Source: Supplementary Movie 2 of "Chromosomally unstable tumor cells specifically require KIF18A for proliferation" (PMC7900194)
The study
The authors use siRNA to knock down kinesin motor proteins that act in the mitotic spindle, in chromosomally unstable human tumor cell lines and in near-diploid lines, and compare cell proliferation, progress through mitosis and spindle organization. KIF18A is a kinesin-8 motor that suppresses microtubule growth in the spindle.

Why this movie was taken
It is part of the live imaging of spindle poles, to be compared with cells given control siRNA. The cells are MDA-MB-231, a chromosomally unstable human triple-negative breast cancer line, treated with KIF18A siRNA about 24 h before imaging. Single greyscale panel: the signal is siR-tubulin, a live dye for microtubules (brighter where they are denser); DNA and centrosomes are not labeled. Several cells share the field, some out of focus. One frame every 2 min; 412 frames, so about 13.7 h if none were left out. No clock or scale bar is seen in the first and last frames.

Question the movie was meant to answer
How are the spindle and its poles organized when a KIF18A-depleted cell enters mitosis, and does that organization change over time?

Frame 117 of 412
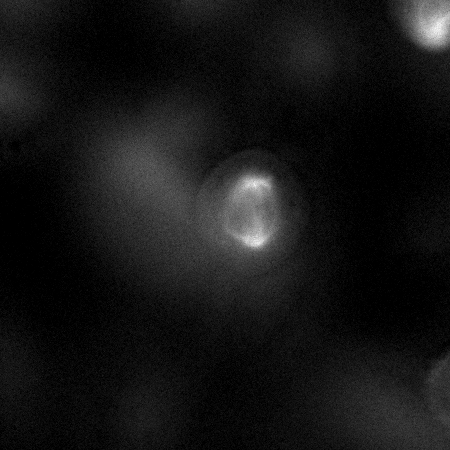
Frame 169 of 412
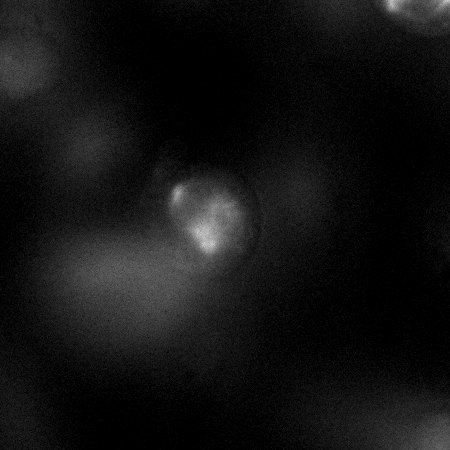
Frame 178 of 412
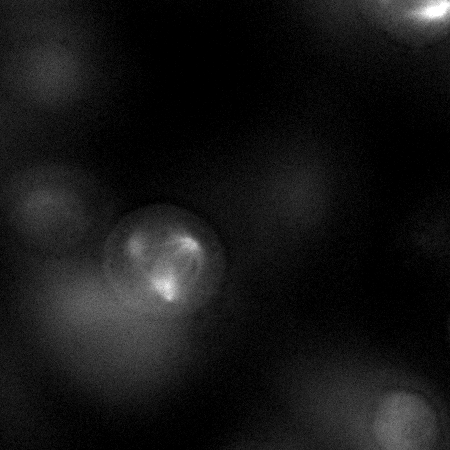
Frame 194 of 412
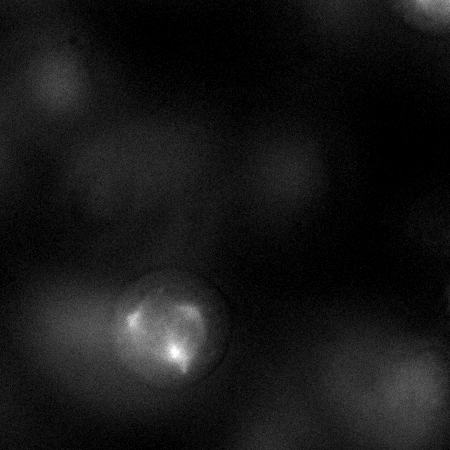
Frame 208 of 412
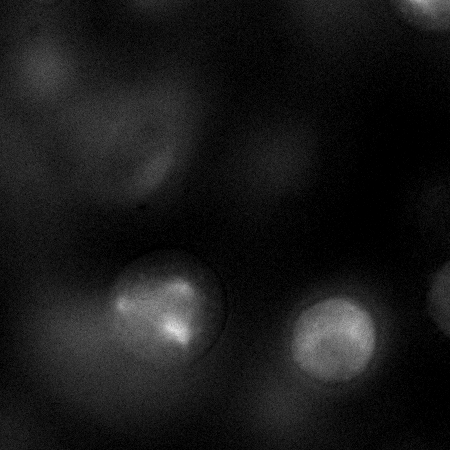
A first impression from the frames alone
One pole of an established two-poled spindle divides after about 4.5 h in mitosis, while the opposite pole stays whole. Frames: two poles are joined by curved bundles at frame 130. By frames 141-153 one end has two separated foci, and by frame 177 three foci form a triangle that persists to frame 412. The dense opposite pole never visibly divides into two lasting foci in the remaining 9 h. Established knowledge: long arrest and KIF18A loss are each linked to pole or centrosome fragmentation. Inference: if excess spindle force or elapsed time alone caused the split, both poles should be at similar risk. A split on one side suggests a weaker pole, such as one with an extra or disengaged centriole, less pericentriolar material or an uneven chromosome load. That asymmetry is not explained by the background.

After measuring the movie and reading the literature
One end of a two-ended spindle divides
In one cell lacking the motor KIF18A, a two-poled spindle gains a lasting third pole about 4.5 hours into filming, as the paper already reports, but this one cell cannot show that one pole was weak or that the other stayed whole.

What cannot be tested comes first. A weaker pole would need centriole, pericentriolar and DNA labels, marked old and young centrosomes, and many cells. This movie offers tubulin alone and one followed cell.

A mitotic spindle normally has two poles. In this KIF18A-depleted breast cancer cell the spindle keeps two for over four hours and then gains a third. That part is seen in 1 of 1 followed cell. A blob counter finds three or more foci in 0-4% of frames 61-130, 40% of 131-150 and 94% of 181-232; the control cell gives 3% and a cell born multipolar 93%. The counter also gives 28% in frames 4-60, probably from bright spots near a pole, and only 67-78% in frames 233-320. The third focus is hinted at in frame 132, recurs from 140 and sharpens at 150-152, about 4.4-5 h after filming began.

The finer claims are weaker. When first detected repeatedly the new focus is already about 46 px from the right/top pole and 58 px from the dense pole. It rises into focus as the spindle rolls, so the act of division is not seen. A bundle makes the right/top pole the likely parent, by inference. The dense pole can be followed only to about frame 236, not for nine hours. Later the spindle has more than three apices, and the lower mass shows two foci at 359-364, though some counted foci are looped bundles.

The proposed weak pole is not supported. With one event, one pole must break first even if both are equally fragile. The splitting pole was wider beforehand only in frames 101-126, and narrower before and after; focus limits this test. A pole that stays whole is shown in 0 of 2 other movies: in Movie 4 the second pole looks double about 16 min later, and Movie 6, where the new focus is tied to the bright pole, ends with several foci.

The paper already covers the event. The caption names pole splitting; Fig. 4g pictures one pole giving off a focus while its partner stays single; Fig. 4i counts it and Fig. 5e times it. The authors favour pericentriolar fragmentation. Figs 6-9 were not opened as images. The nearest independent result is the same bipolar-to-tripolar change with rolling spindles after CENP-W loss. Nothing new is shown; which pole splits remains an open question.

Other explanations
1. A third pole present earlier and hidden by overlap or depth, revealed by rolling. For: the new focus is already about 46 px away when detected and rises into focus as the spindle turns; 28% of frames 4-60 count three foci, probably but not certainly spots. Against: over frames 61-130, with changing spindle angle and projected length, 3 or more foci appear in only 0-4%. About 10% for a pole present long before; a split hidden in depth minutes earlier is part of the main explanation.
2. A truly weaker pole (extra or disengaged centriole, less pericentriolar material, uneven chromosome load). The tests it needs cannot be run here: no centriole, pericentriolar or DNA label, no mark of old and young pole, n = 1. The one proxy, pole width before the split (top, which splits, versus bottom), came out against a consistently wider splitting pole: 22.7/31.8 px in frames 60-80, 24.2/30.2 in 81-100, 29.3/28.3 in 101-115, 29.9/25.2 in 116-126, 25.6/29.4 in 127-134. It is wider only in 101-126. Its blob signal was higher until frame 115 and lower after 116 (80/56, 86/73, 83/64, 83/88, 73/90). Focus affects these, and the width test was not validated on a known pre-split pole, so the null is weak. In Movie 6 and Fig. 4g the bright pole gives off the focus; in Movie 4 both poles appear to divide. About 8%.
3. The new pole came from the dense pole, or formed away from both. Against: the bundle at frames 132-139 runs from the right/top pole. About 7% (overlaps the others).
4. Arrest time alone, through centriole disengagement. Not separable in tubulin images and compatible with the main explanation; the paper finds splitting does not require arrest but may be enhanced by it.

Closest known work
PMC7900194 (source, opened in passages): nearest; same phenotype and movie; reports splitting and timing and pictures a one-sided split; sidedness not scored in what I read. PMC4198083 (opened in passages): nearest independent paper; CENP-W-depleted HeLa cells form bipolar spindles that then gain a new pole (36 min in the example) and become tripolar, with large-scale rolling of spindles; over 40% of 140 cells versus 1.3% of controls; different perturbation, kinetochore-force explanation. PMC5474744 (opened in passages): time-dependent centrosome fragmentation and centriole disengagement during mitotic delay in RPE1; no sidedness in the passages read. Abstracts only: PMC6073210 (adducin-1 loss, centriole splitting, multipolar spindles); PMC4579388 (old and young centrosomes differ in kinetochore-microtubule stability); PMC11252449 (centrosome age makes half-spindles unequal). Left as new: nothing shown here; only the unasked question of which pole splits.

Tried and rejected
Tested whether the splitting pole was consistently wider beforehand: no. Tested whether the dense pole could be followed to the end: not past about frame 236-260. Duplicated frames and saturation: neither a problem. Early spots near the right pole (frames 8-56) as a pre-existing double pole: judged vesicle-like, since the pole reads as single afterwards, but not excluded. Neighbour cell: cut by the image edge, not scored. Not run: matching Fig. 4g to this movie, the blob counter on Movies 4 and 6, and opening Figs 6-9; two last literature searches were refused at the call limit.

